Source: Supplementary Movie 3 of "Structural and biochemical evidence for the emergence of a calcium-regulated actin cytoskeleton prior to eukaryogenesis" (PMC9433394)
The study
The authors make two-domain gelsolin-like proteins (2DGels) encoded by Asgard archaea and test how they interact with eukaryotic actin, using crystal structures, assays with purified proteins and expression in human cells.

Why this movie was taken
It tests one protein, MKD1-2DGel, from the Lokiarchaeum Candidatus Prometheoarchaeum syntrophicum MK-D1, on purified skeletal muscle actin (rabbit or chicken; which one is not stated for this assay). There are no cells. Actin (0.6 µM, 12% Alexa488-labelled) was polymerised for 10-20 min, then 10 µM MKD1-2DGel was added. Bright lines are fluorescent actin filaments seen by TIRF microscopy; the gelsolin is not labelled. Left panel: 1 mM EGTA, which chelates calcium. Right panel: 1 mM CaCl2. The buffer contains methylcellulose. Images were acquired every 15 s, but this is a shortened, slowed-down version of Movie 2, so frames may be repeated. No clock or scale bar is visible in the frames supplied, and the moment of protein addition relative to the first frame is not stated.

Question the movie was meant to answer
What happens to pre-formed actin filaments over time with MKD1-2DGel, and does it differ between the EGTA and calcium conditions?

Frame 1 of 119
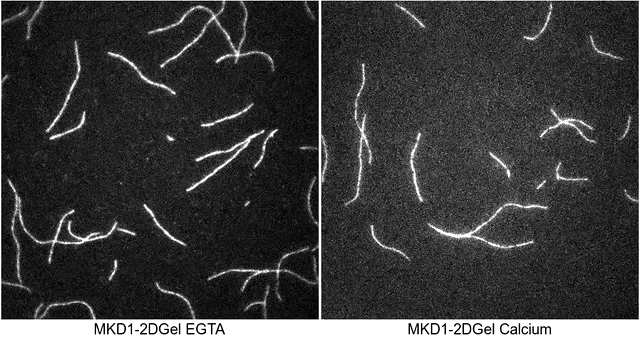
Actin subunits have assembled into micrometre-scale filaments in both chambers, giving the gelsolin polymer to act on. Each filament is a two-stranded helix of actin that adds and loses subunits faster at its barbed end than at its pointed end. At 0.6 µM, actin sits above the usual barbed-end critical concentration (about 0.1 µM) but near that of the pointed end, so filaments with free barbed ends should grow slowly, whereas capping or monomer sequestration could stall or shrink them.

Human gelsolin, activated by calcium, binds filament sides, severs them and caps the new barbed ends. The experiment asks whether the smaller, two-domain archaeal protein, in roughly 17-fold excess over actin, does anything similar, and whether it needs calcium.

For now, most filaments in both conditions are long, continuous and gently curved, with few short pieces and no obvious rows of aligned fragments that would betray recent severing. Some run together and then fork; this is probably overlap or bundling by methylcellulose crowding, since no branching factor is listed. The EGTA field holds more filaments, but one frame cannot separate a gelsolin effect from uneven starting density. Whether the protein is already present is unknown.

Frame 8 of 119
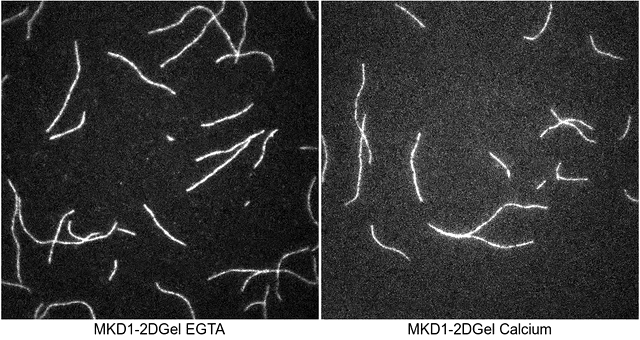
The actin filaments show no resolvable growth, shortening, breakage or movement in either condition: every filament keeps its ends, its curvature and its crossings, and the forked pair in calcium stays joined as before. This probably does not show stable filaments. Even filaments held near the surface by methylcellulose usually wriggle a little between 15 s exposures, and here not even the free ends shift, so these frames are most likely one acquisition repeated to slow the movie.

Even if one true interval had passed, a free barbed end in 0.6 µM actin would add at most about 6 subunits per second, or roughly 0.25 µm in 15 s, close to the resolution limit. The lack of growth therefore cannot be read as capping or sequestration by MKD1-2DGel, nor the lack of breaks as failure to sever. For now, this is the shared starting state for both conditions.

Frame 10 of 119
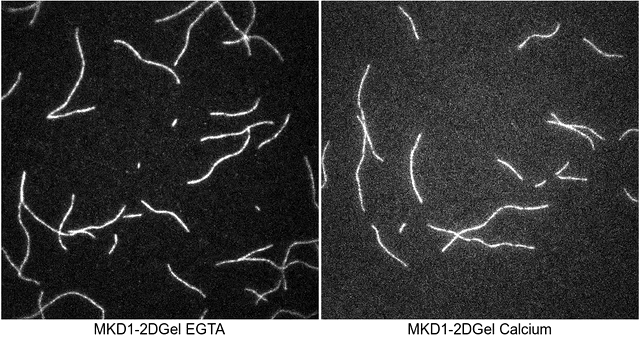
The actin filaments are now bending, sliding and swivelling in both conditions, but neither shows convincing severing or shortening. Whole filaments change curvature, and a short rod in EGTA turns to a new angle, as expected of thermal motion in polymer held near the glass by methylcellulose rather than firmly attached. This sudden shift everywhere supports the earlier reading that the still frames repeated one exposure.

The motion also resolves the calcium fork: the two filaments now cross as an X with a freed end, so they were overlapping or loosely associated, not branched. Isolated filaments keep roughly the same length, so any growth or loss is below what can be measured here.

A tiny filament appears in each field, but no neighbour shows a matching gap, so both probably drifted in from solution rather than being cut. MKD1-2DGel therefore has no visible effect yet, if it is present, and calcium makes no clear difference.

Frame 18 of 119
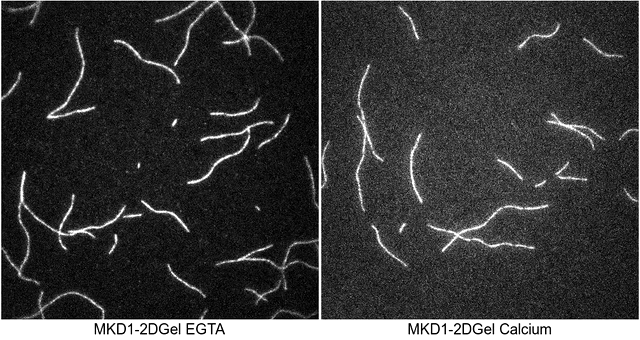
The actin filaments did not visibly change in either condition. Every end, bend and crossing keeps its place, including the loose X in calcium and the short free rods in EGTA. Filaments that had just been sliding and swivelling would not all stop together, so this is most likely another repeated exposure. The stillness therefore says nothing about whether MKD1-2DGel caps, severs or stabilises actin.

The held view does show that some filaments, notably the crossing pair in calcium, are unevenly bright, with narrow dim spots along their length. With only 12% of subunits labelled, random clustering of Alexa488-actin probably explains these spots. A fresh cut could look similar before its two ends drift apart, so the test is whether the pieces separate or move independently in the next true exposure. For now both filaments remain continuous in course, and calcium has made no demonstrable difference.

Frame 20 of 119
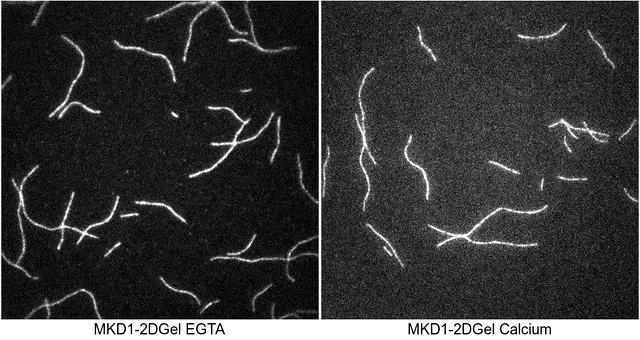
The actin filaments are moving thermally again in both conditions, and most isolated ones keep about the same length, so MKD1-2DGel is causing no widespread severing yet. In calcium, the unevenly bright crossing pair stays continuous across its dim spots, which supports sparse labelling over hidden cuts.

The first hints of cutting are local. In the crowded calcium cluster, two long filaments appear to have become at least three shorter pieces whose lengths add up to nearly the original pair, not counting the small arm that has left the V just below. In EGTA, the uppermost filament of the central group has lost about a quarter of its length, and a rod of roughly the missing size now lies nearby. Overlap in the cluster, or a rod drifting in from solution, could mimic either cut.

The sharp V in EGTA opens, but this is no break: its two filaments already had separate ends at the start, and actin is too stiff (persistence length about 10 µm) to fold so tightly easily. A fork elsewhere in EGTA loosens into two filaments lying side by side, again fitting loose association rather than branching. Calcium dependence remains unproven.

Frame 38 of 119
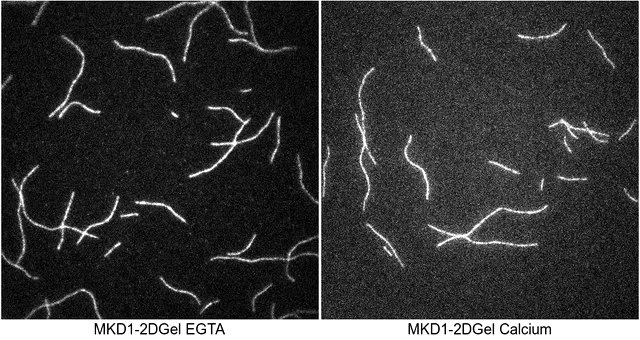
The actin filaments did not visibly change in either condition: even the shortest EGTA rods and the crowded calcium cluster, which had just been moving thermally, keep their positions throughout. This is almost certainly one exposure held on screen, so the stillness is not evidence that MKD1-2DGel stabilises or crosslinks actin. Only two real changes have appeared so far, and as consecutive 15 s acquisitions they have aged the filaments by only about 30 s.

The held view shows the two EGTA filaments of the opened V lying side by side, as expected of a loosely associated pair that was separate from the outset. The better candidates for cutting are the shortened EGTA filament with a rod of matching length nearby and the extra pieces in the calcium cluster. They suggest slow, early severing in both conditions, but too few events have appeared to show calcium dependence, and capping is still undemonstrated.

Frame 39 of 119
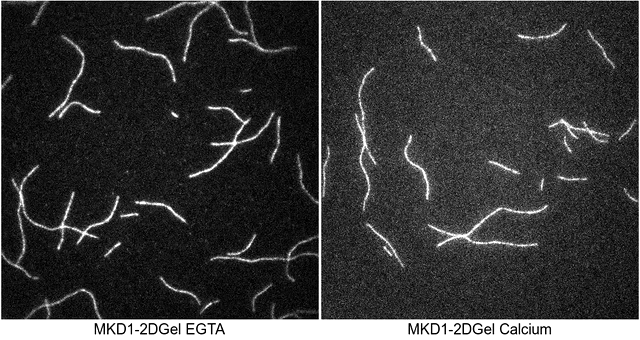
The actin filaments did not visibly change in either condition, and this is almost certainly the same exposure still being held. In EGTA, even the shortest rods, which should diffuse and rotate most readily, keep their exact position and angle, and faint background specks stay in place beside them. The stillness therefore adds no time in which MKD1-2DGel could have acted, and cannot be read as capping, stabilisation or a lack of severing.

Most short rods in EGTA do not settle the matter either, because short filaments can come from recent nucleation, handling or diffusion from solution as well as from cutting. The stronger evidence is a tracked filament splitting into pieces whose lengths add up to the original. The shortened filament and its matching rod in EGTA, and the extra pieces in the calcium cluster, are the first candidates for this, but one of each is too few to separate protein from chance or to judge calcium dependence.

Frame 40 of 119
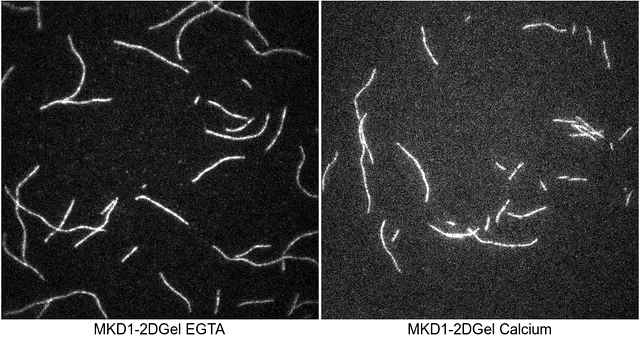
MKD1-2DGel now appears to be severing actin, clearly in calcium and much less in EGTA. Filaments have moved everywhere, so this is a true new exposure. In calcium, the rising filament of the crossing pair has separated into several independently angled pieces, and two isolated rods and the filament near the upper right corner have each become two shorter pieces lying close to their old course. Those neighbouring fragments fit cutting far better than diffusion or loss from ends. Other calcium filaments, including the long pair on the left, remain continuous.

This weakens my earlier view that the crossing pair's dim spots were only sparse labelling; some may have been cuts whose ends had not yet parted.

Most EGTA filaments keep their length. One possible cut is the long lower arm of the central hairpin, now a shorter filament plus a small piece of roughly matching total length, so calcium may enhance severing rather than strictly permit it.

Probably, calcium stabilises a gelsolin form that disrupts subunit contacts from the filament side; capping remains untested.

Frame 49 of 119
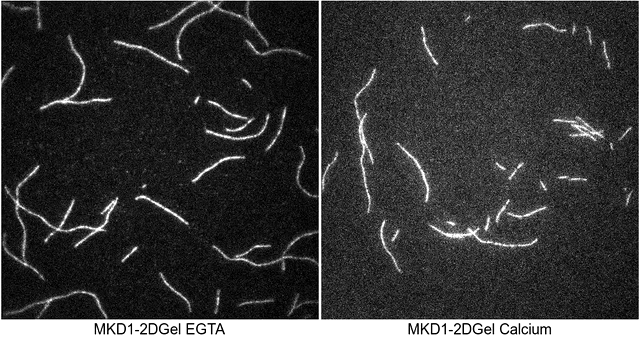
The actin filaments did not visibly change in either condition. The short calcium fragments, which should diffuse most freely, keep their exact positions and angles, as do the long EGTA filaments, so this is almost certainly the frame 40 exposure still being held. It adds no reaction time, and the fragments' persistence says nothing yet about capping or stability.

The calcium fragments still lie in loose rows with gaps between them, consistent with cuts made shortly before this exposure, although no single cut was caught in progress. Shortening from the ends is a poor explanation for internal gaps: pointed ends of muscle actin usually lose less than about one subunit per second, only tens of nanometres in 15 s. The next true exposure can test whether the pieces are cut again, and whether they regrow or rejoin, which barbed-end capping by MKD1-2DGel would oppose.

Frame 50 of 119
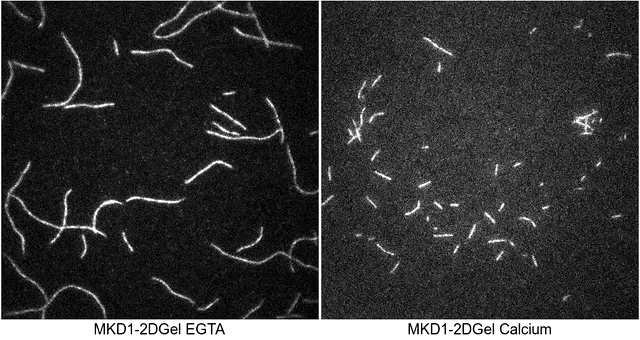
MKD1-2DGel is now severing actin throughout the calcium chamber, and visible polymer has begun to be lost. The left-hand pair and the isolated filament beside it, still continuous at the last exposure, have become short rods, and the lower crossing filaments are also in pieces. The number of separate pieces has about doubled, and many lie near the old courses at new angles, so each long filament was probably cut several times. Loss from the ends would leave one shorter filament, not a trail of pieces, and new nucleation would not remove the originals. Total visible length has fallen by nearly a third, so some cut actin has already left view or depolymerised. The cluster of short, criss-crossed pieces is probably held together by crowding or entanglement.

Most EGTA filaments merely bend and slide, with total length unchanged, so the moved field and equal protein dose cannot explain the contrast. One good candidate cut is near the top: a filament is about a fifth shorter, and a small rod of the missing length lies beside its old end.

More cuts this interval than last could reflect mixing or gradual binding. Capping remains untested: little regrowth would be resolvable yet.

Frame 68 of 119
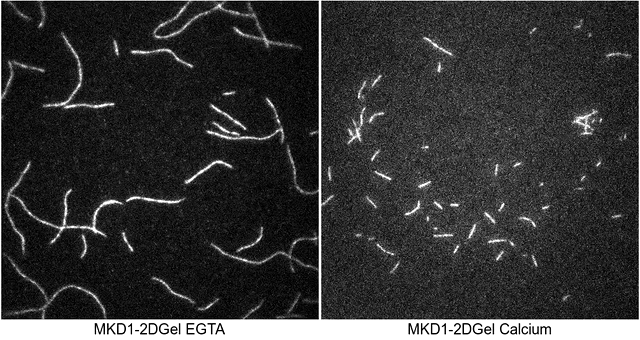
The actin filaments did not visibly change in either condition. Even the smallest calcium fragments, which should diffuse and rotate most freely, keep their positions and angles, so this is almost certainly the frame 50 exposure held on screen. The pause does not mean that severing has finished or that MKD1-2DGel has stabilised the pieces.

The held view shows that severing in calcium is extensive but incomplete: one straight filament near the top is still clearly longer than the surrounding rods. It is probably not uncut, because it is about a fifth shorter than before and a small piece of the missing length lies just beside it. Severing at random sites would leave such survivors, and a long filament offers more sites than a short one, so it is a good candidate for the next cut.

In EGTA, one filament beside the central group has narrow dim spots, and its lower end lies close to the end of another filament. That could be slow severing without calcium, but uneven labelling and chance proximity explain it equally well.

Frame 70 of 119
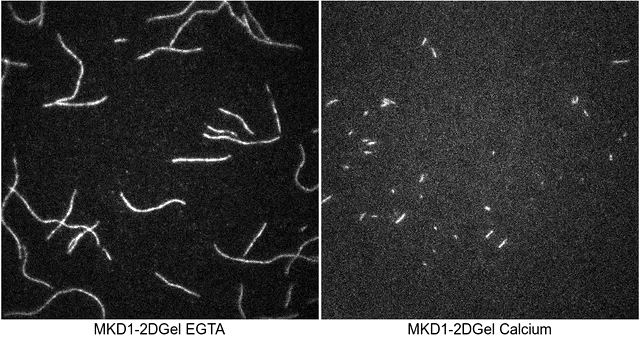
MKD1-2DGel is still breaking down actin in calcium, and the loss of visible polymer that began with the previous exposure is now severe: only about a quarter of the starting filament length remains. The long survivor near the top, which I flagged as the likely next target, has been replaced by two short, differently angled pieces near its old course, as repeated severing would produce. Elsewhere many rods are gone, those left are mostly smaller, and the criss-crossed cluster has shrunk to a few specks.

Cutting alone conserves polymer, so the loss needs another step. Very short fragments probably diffuse out of the thin TIRF layer, because methylcellulose holds them less well. Depolymerisation, helped if excess gelsolin sequesters monomer, could add to this; the movie cannot separate the two.

EGTA filaments mainly bend and slide at similar length. The dim-spotted one shows no separated segments while its lower neighbour moves away, so no cut is shown there. The small rod that parted from the upper filament stays separate at the same length, which supports a real cut there.

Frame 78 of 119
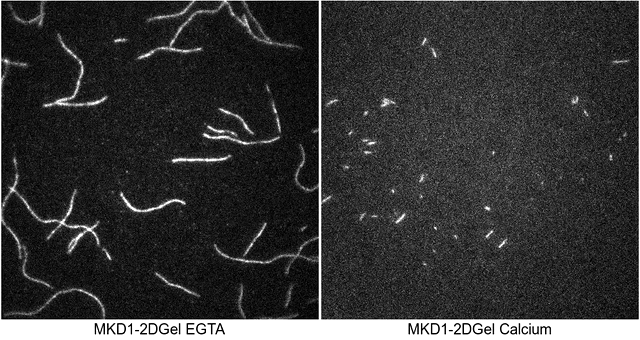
The actin filaments did not visibly change in either condition. Even the smallest calcium specks, which should diffuse away or rotate fastest, stay exactly in place, so this is almost certainly the frame 70 exposure still being held. The pause does not show that MKD1-2DGel has finished cutting or that the remaining calcium rods are protected.

The held view shows a higher, grainier background in calcium than in EGTA. This haze is not a sign of released actin: it was already there while the filaments were long, and it has not risen as they disappeared. Labelled actin freed from filaments may be too dilute in the thin TIRF layer to see, so the background cannot decide between depolymerisation and fragments diffusing away.

In EGTA, the dim-spotted upright filament meets the end of a long neighbour at a sharp corner. Stiff actin rarely bends that tightly, so this is probably two ends lying close together, by chance or after a cut. If the upright filament is being severed slowly without calcium, its segments should separate at the dim spots in the next true exposure.

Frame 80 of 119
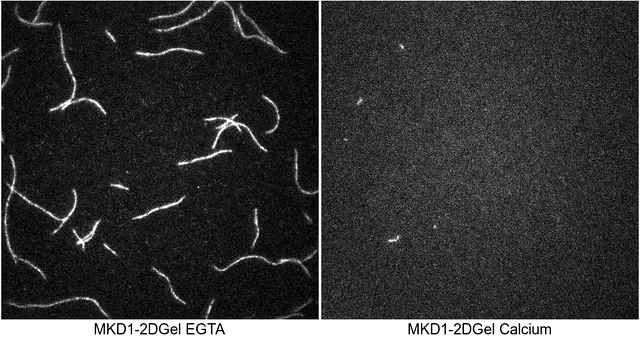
MKD1-2DGel has removed nearly all visible polymer in calcium, while most EGTA filaments remain long. In calcium, about thirty small pieces have become a few specks in one true exposure. Ordinary loss from pointed ends is probably too slow for this, so repeated cutting into pieces that diffuse away or quickly fall apart is more likely. Excess gelsolin may also keep released actin from repolymerising, but the images cannot show that.

In EGTA, the wavy filament at the centre has separated into a filament and a small rod. This is probably not a cut: a filament and a rod of these same two lengths lay side by side from the start, so they had only aligned end to end, or briefly annealed. In the lower-left group, the crossing filament now ends early with short pieces near its former course, but these overlap too much for their lengths to be added up. The dim-spotted upright filament stayed whole as it left the sharp corner, so that contact was between two filament ends.

The two clearest earlier EGTA cuts, in the upper filament and the central group, have kept their separate pieces. Calcium therefore probably accelerates severing rather than strictly enabling it, although spontaneous breakage could explain individual events.

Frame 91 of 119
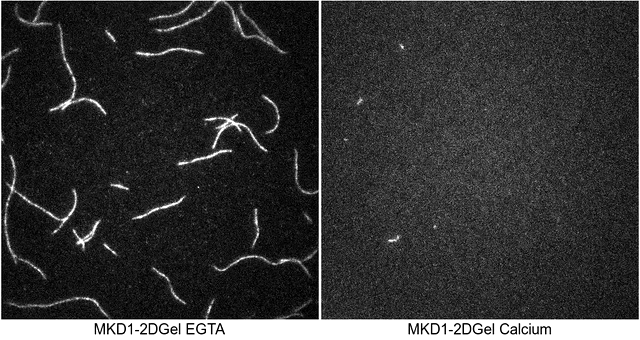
The actin filaments did not visibly change in either condition. The smallest calcium specks and the short EGTA rods, which should diffuse and rotate most readily, keep their exact positions, so this is almost certainly the frame 80 exposure still being held. The lack of regrowth in calcium therefore says nothing about capping or monomer sequestration, and the intact EGTA filaments have not survived any extra reaction time.

The held view does help rule out two trivial explanations for the empty calcium field. The few remaining pieces are still compact, so a gross loss of focus is unlikely. Photobleaching should have dimmed filaments along their whole length, whereas here they first broke into short rods that were still bright. Severing by MKD1-2DGel, followed by fragments diffusing away or depolymerising, remains the best explanation. The final survivors may be pieces not yet cut again, or small clumps stuck to the glass.

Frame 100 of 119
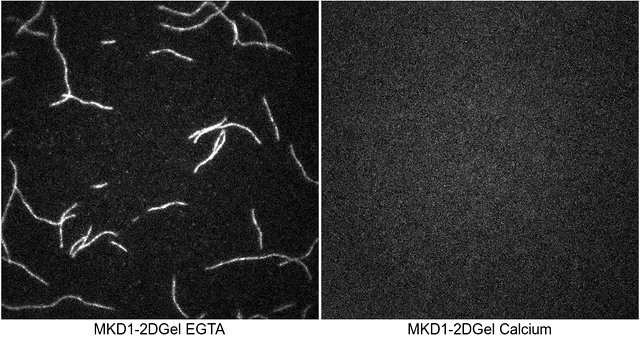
MKD1-2DGel has now cleared all resolvable actin filaments from the calcium field. Even the last compact pieces have gone, so my suggestion that they might be clumps stuck to the glass now looks less likely. They probably were cut again, depolymerised or diffused out of the TIRF layer. Nothing has regrown, which fits capped ends or sequestered monomer but proves neither.

In EGTA, the isolated filament below the centre looks shorter, with a tiny piece lying along its old line beyond a gap. This is weak evidence for a cut: the piece is less than half as bright as the filament, as expected if part of one continuous filament has lifted out of the thin TIRF layer. The upper isolated filament also looks about a third shorter, with faint ends and no new partner piece, which fits the same explanation better than severing.

Most EGTA filaments still persist, and the central group has drawn together side by side, probably through methylcellulose crowding. Calcium therefore strongly accelerates disassembly, while the few EGTA events remain compatible with slow severing or spontaneous breakage.

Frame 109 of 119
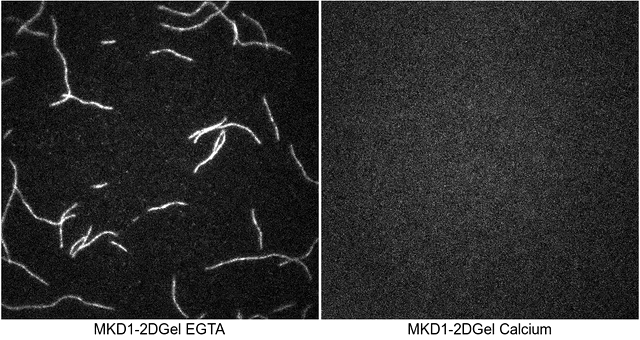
The actin filaments did not visibly change in either condition. Even the tiny EGTA piece in line with the isolated filament, which should diffuse fastest if it were free, keeps its exact place, so this is almost certainly the frame 100 exposure still being held. The calcium field has therefore not been shown to stay empty for any longer, and its lack of regrowth is no stronger evidence for capping or monomer sequestration.

That tiny piece is clearly dimmer than the filament it lines up with. It may be the tip of the same filament, with the stretch between arched up out of the thin TIRF layer, or a free fragment drifting upward; sparse labelling could also dim it. Either way, it shows how actin can vanish from view without depolymerising, as calcium fragments might.

With nothing left in calcium to judge focus by, the case for real disassembly rests on the earlier sequence of long filaments, then rods, then specks. Cutting by MKD1-2DGel in EGTA remains unproven, because no gelsolin-free control is shown here.

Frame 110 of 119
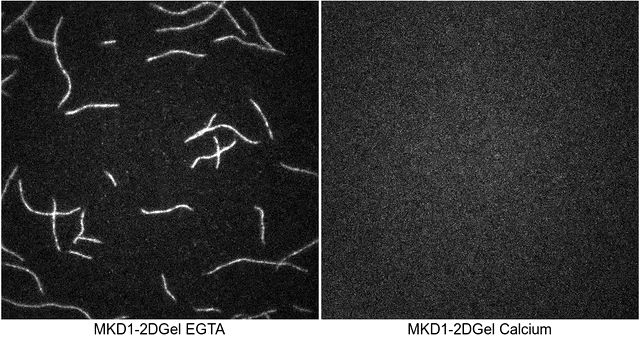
Most actin filaments in EGTA survive and keep moving thermally, while the calcium field stays empty through another true exposure, so the contrast between the two chambers holds.

In EGTA, the isolated filament below the centre is one continuous line again, nearly as long as the shortened filament, gap and tiny piece together, and the upper filament has recovered more than half of the length it had seemed to lose. Growth is probably too slow for that, so those segments had most likely drifted briefly out of the thin TIRF layer, although annealing could also close the first gap. A shorter curved filament near the lower edge deserves the same caution.

Drift does not explain every EGTA event. The small rod that parted from the upper filament, and the shorter piece that left the long arm of the central group, are still separate and about the same length as when they appeared. These look like real, rare breaks.

The central group has opened into crossing filaments, and the junction beside the former V has separated, so these contacts were weak crowding rather than crosslinks. In calcium, the lack of regrowth fits sequestration or capping, but renucleation at 0.6 µM actin would be slow anyway.

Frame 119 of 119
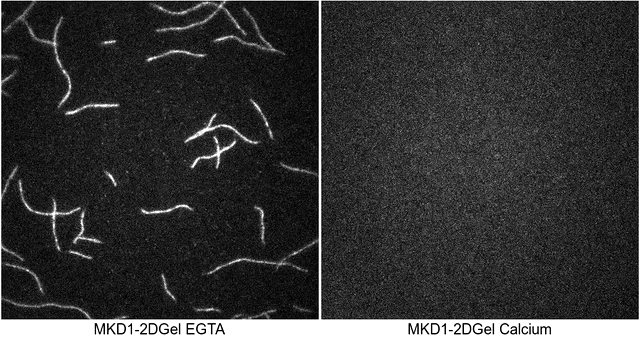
The actin filaments did not visibly change in either condition. In EGTA even the shortest rods keep their position and angle, so this is almost certainly the frame 110 exposure held to the end, and the empty calcium field gains no extra reaction time.

Across the distinct exposures, which are consecutive 15 s images, calcium filaments went from first widespread breaks to none resolvable in four steps, about a minute. Because rods appeared while total visible length was still conserved, MKD1-2DGel probably severs filaments along their sides when calcium is present, rather than only drawing monomer away from their ends. With EGTA, the same dose leaves most filaments long and mobile and total length within about 10% of its starting value. Any severing there is weak: a few filaments broke into lasting pieces whose lengths add up, which drift out of the TIRF layer cannot explain but spontaneous breakage could.

Still unresolved are whether the protein caps ends, and whether fragments depolymerise or merely diffuse away. No gelsolin-free control is shown, but the study's companion movie with Loki2DGel in calcium keeps its long filaments, so calcium alone is an unlikely cause.

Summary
MKD1-2DGel takes pre-formed actin filaments apart in two overlapping stages when calcium is present: it first cuts them into rods, and then the visible polymer disappears. Each exposure is held over many frames, so only the nine distinct exposures, consecutive at 15 s, count as time.

Through frames 1-39, filaments in both chambers mainly bend, slide and swivel, with first hints of cutting at frame 20. At frame 40, several calcium filaments have become neighbouring pieces while total visible length is conserved. By frame 50 nearly all are short rods and almost a third of the length is gone; about a quarter remains at frame 70, only specks at frame 80, and nothing at frame 100. First widespread breaks to none takes four steps, about a minute. In EGTA most filaments stay long and mobile to frame 119.

The protein probably binds filament sides in a calcium-supported form and breaks subunit contacts. Cutting alone conserves polymer, so fragments must then have depolymerised, diffused out of the TIRF layer, or both.

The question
In 1 mM calcium, pre-formed filaments are severed and then vanish; in EGTA most persist. The movie clearly answers whether the outcome differs, but only partly explains how. Frames 40 and 50 are the key evidence: rows of short pieces near the old filament courses indicate side severing rather than loss from ends. Frames 50, 70, 80 and 100 show disappearance, and frames 110-119 show the surviving EGTA filaments.

Rare breaks do occur in EGTA: at frames 40 and 50, and probably 20, a filament split into pieces whose lengths add up and which stayed apart in later exposures. Whether the protein or spontaneous breakage caused them is unproven. Other apparent EGTA breaks, at frames 80 and 100, were a pre-existing rod separating and segments drifting out of the TIRF layer. Capping and monomer sequestration are not tested. There is no gelsolin-free control, but in the study's companion movie Loki2DGel with calcium leaves a dense filament network, so calcium alone is an unlikely cause.

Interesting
1. Calcium filaments show little change until frame 40, then most fragment by frame 50. This could reflect delayed addition or mixing, or cooperative severing in which bound protein weakens neighbouring contacts. The jump is clear; its cause is uncertain. Flow labelled MKD1-2DGel in at a known time, vary its dose, and count cuts per filament length.

2. Polymer vanishes within a few exposures, probably too fast for simple pointed-end loss, and the background does not rise as it goes. Fragments may escape the surface or fall apart, with excess gelsolin holding monomer. I am confident about the loss, not its route. Tether filaments along their length, and measure pelletable actin in parallel.

3. EGTA filaments show no obvious net growth over these two minutes, yet the full-length version of this movie shows the EGTA field later gaining about two-thirds more visible filament, while calcium stays empty. MKD1-2DGel without calcium therefore probably does not fully block assembly, although filaments settling from solution could add to the gain. Measure elongation from anchored seeds in EGTA, with and without the protein, at known free actin.

